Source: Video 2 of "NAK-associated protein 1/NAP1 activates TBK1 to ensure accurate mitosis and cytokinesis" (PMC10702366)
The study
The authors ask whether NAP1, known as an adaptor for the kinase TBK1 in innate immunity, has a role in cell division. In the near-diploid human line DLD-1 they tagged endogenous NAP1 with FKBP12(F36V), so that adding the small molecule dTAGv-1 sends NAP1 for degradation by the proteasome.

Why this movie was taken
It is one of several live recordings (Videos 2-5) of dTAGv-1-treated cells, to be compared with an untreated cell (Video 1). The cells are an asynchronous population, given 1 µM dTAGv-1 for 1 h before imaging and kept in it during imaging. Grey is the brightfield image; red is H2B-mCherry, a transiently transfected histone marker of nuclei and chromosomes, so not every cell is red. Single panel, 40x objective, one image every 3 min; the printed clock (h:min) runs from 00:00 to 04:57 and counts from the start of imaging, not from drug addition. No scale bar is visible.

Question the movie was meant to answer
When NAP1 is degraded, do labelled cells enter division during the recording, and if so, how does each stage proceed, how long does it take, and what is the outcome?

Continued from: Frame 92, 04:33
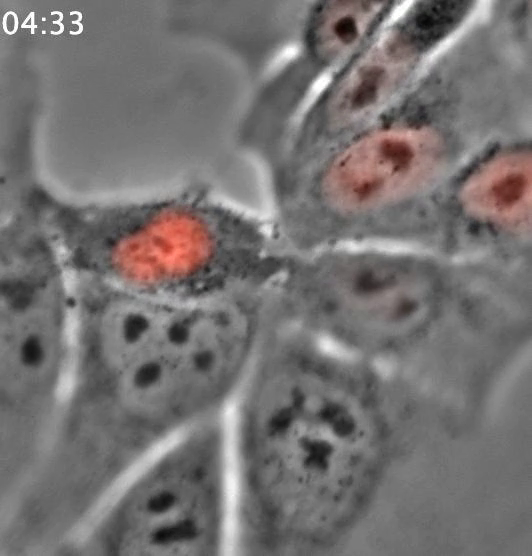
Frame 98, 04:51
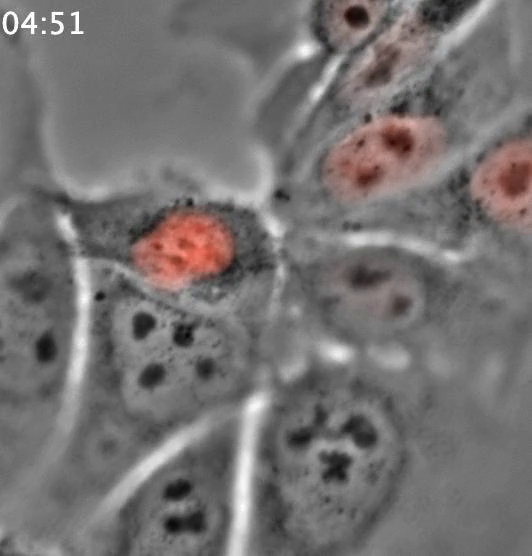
The central cell is consolidating its return to interphase as one undivided cell. Its H2B-mCherry nucleus stays single, with no second nucleus or cleavage furrow about 50 min after it re-formed, and its growth is levelling off at about three-quarters of its area at the start of the movie. The small dark bodies inside it persist and look somewhat more distinct by 04:51, as expected if small nucleoli are growing or fusing while ribosomal transcription resumes, though they remain much smaller than the neighbours' nucleoli. The notch becomes shallower and one lobe stays paler, probably because the nucleus is flattening and its chromatin is still loosening.

The cell is also rejoining the sheet. The dark, pointed ends facing the labelled neighbours give way from about 04:42 to a broader edge with a continuous border, and pale, thin cytoplasm spreads beyond the granules. Integrin adhesion, actin-driven spreading and rebuilt cell-cell contacts probably drive this.

The neighbours keep their nucleoli, so no other cell visibly enters mitosis here. The untreated cell of this study has separated and cleaved into two by this stage of its own division, so the undivided outcome is abnormal, but one cell cannot show that NAP1 loss caused it.

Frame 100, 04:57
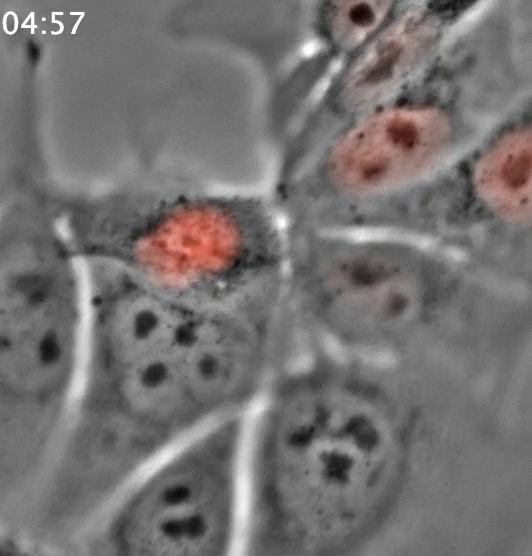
The central cell ends the recording as one interphase-like cell that is still settling into the sheet. Its H2B-mCherry nucleus stays single and shallowly notched, with no furrow or second nucleus. The small nucleolus-like bodies inside it look softer by 04:57, so the growth suggested at 04:51 is not a steady trend; a focus change could explain this. Its granular cytoplasm now reaches a straighter border with the labelled neighbours, and its free margin flattens, probably through continued spreading and contact tension.

With NAP1 targeted for degradation, this cell therefore entered mitosis promptly, spent roughly three and three-quarter hours between probable envelope breakdown and nuclear re-formation, and exited undivided. The untreated cell went from the same starting point to separated sisters in about half an hour. Mitotic slippage fits best, although a brief failed anaphase along the line of sight remains possible. Doubled DNA is likely but unmeasured. The neighbours keep their nucleoli, so this is one cell's outcome. Other treated cells in this study also fail to divide cleanly, which fits a NAP1 effect without proving it.

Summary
A dividing cell must condense and align its chromosomes, and the spindle checkpoint holds sisters together until kinetochores attach. With NAP1 targeted for degradation, one labelled DLD-1 cell's nucleoli faded by 00:09 and were gone by 00:12, and its nuclear envelope probably broke down at 00:12-00:15. It rounded only partly and stayed in a prometaphase- or metaphase-like arrest until about 03:33, its condensed chromosomes forming a rosette or tilted plate that roamed the cell while the cortex blebbed intermittently.

From 03:36 the cell contracted sharply; by 03:45 its chromatin had packed into one smooth ball, roughly a quarter smaller in outline, and its cytoplasm into dense lobes. This resembled apoptosis, but the chromatin never fragmented, and by 04:00 it was expanding into one nucleus as the cell respread. Small nucleolus-like bodies appeared from about 04:15-04:18, and at 04:57 the cell was flat, undivided and interphase-like. The collapse was therefore most likely an unusually contractile mitotic exit, with chromosomes clustering as CDK1 activity fell. The neighbours whose nuclei could be read kept their nucleoli.

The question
Yes: one labelled cell entered division, so treatment did not block entry. Condensation and probable envelope breakdown took roughly 15 min (00:00-00:15). The cell then spent about three hours twenty minutes before exit began (01:24 and 02:45 are typical), collapsed at 03:36-03:51 and re-formed one nucleus by 04:00. The untreated cell (Video 1) parted its sisters about half an hour after breakdown and cleaved. Here no sister separation, furrow or daughter appeared, and 04:57 shows the undivided outcome. Mitotic slippage fits best; failed anaphase along the line of sight remains possible.

The movie answers clearly for entry, duration and outcome in this cell, but only partly overall. Full alignment is unresolved and NAP1 loss is unseen. Treated cells in Videos 3 and 4 also failed to divide cleanly, but those in Video 5 did separate their chromosomes, so the defect varies and causation needs counts and rescue.

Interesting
1. The chromosomes roamed with a granule-poor zone often on one side (02:42-03:18). This could mean a monopolar spindle, or a bipolar one poorly anchored at the cortex; TBK1 supports NuMA at spindle poles and dynein levels in other cells [PMC4682058]. I am moderately sure that chromosomes and spindle moved together, but unsure of pole number. Live tubulin and centrosome markers, compared with Eg5-inhibited cells, would test this.

2. The cell survived a collapse resembling apoptosis (03:36-04:00), and a treated cell in Video 3 collapsed and recovered in the same way (00:51-01:15 there). Exit may have released RhoA-driven contraction without a spindle midzone to focus a furrow; brief sublethal caspase activity is another possibility. Recovery is clear, the mechanism a guess, though DLD-1 cells are known to favour slippage over death after long arrest [PMC4868679]. RhoA, cyclin B and caspase reporters, with ROCK inhibition, would separate these.

3. The new nucleus was notched, and an hour after re-forming still had only small nucleolus-like bodies and about three-quarters of its starting area (04:57). Uneven envelope closure or slow nucleolar rebuilding could explain this; my confidence is low to moderate. Lamin and nucleolar markers, chromosome counts and longer tracking with EdU would test structure, ploidy and whether the cell re-enters the cycle.

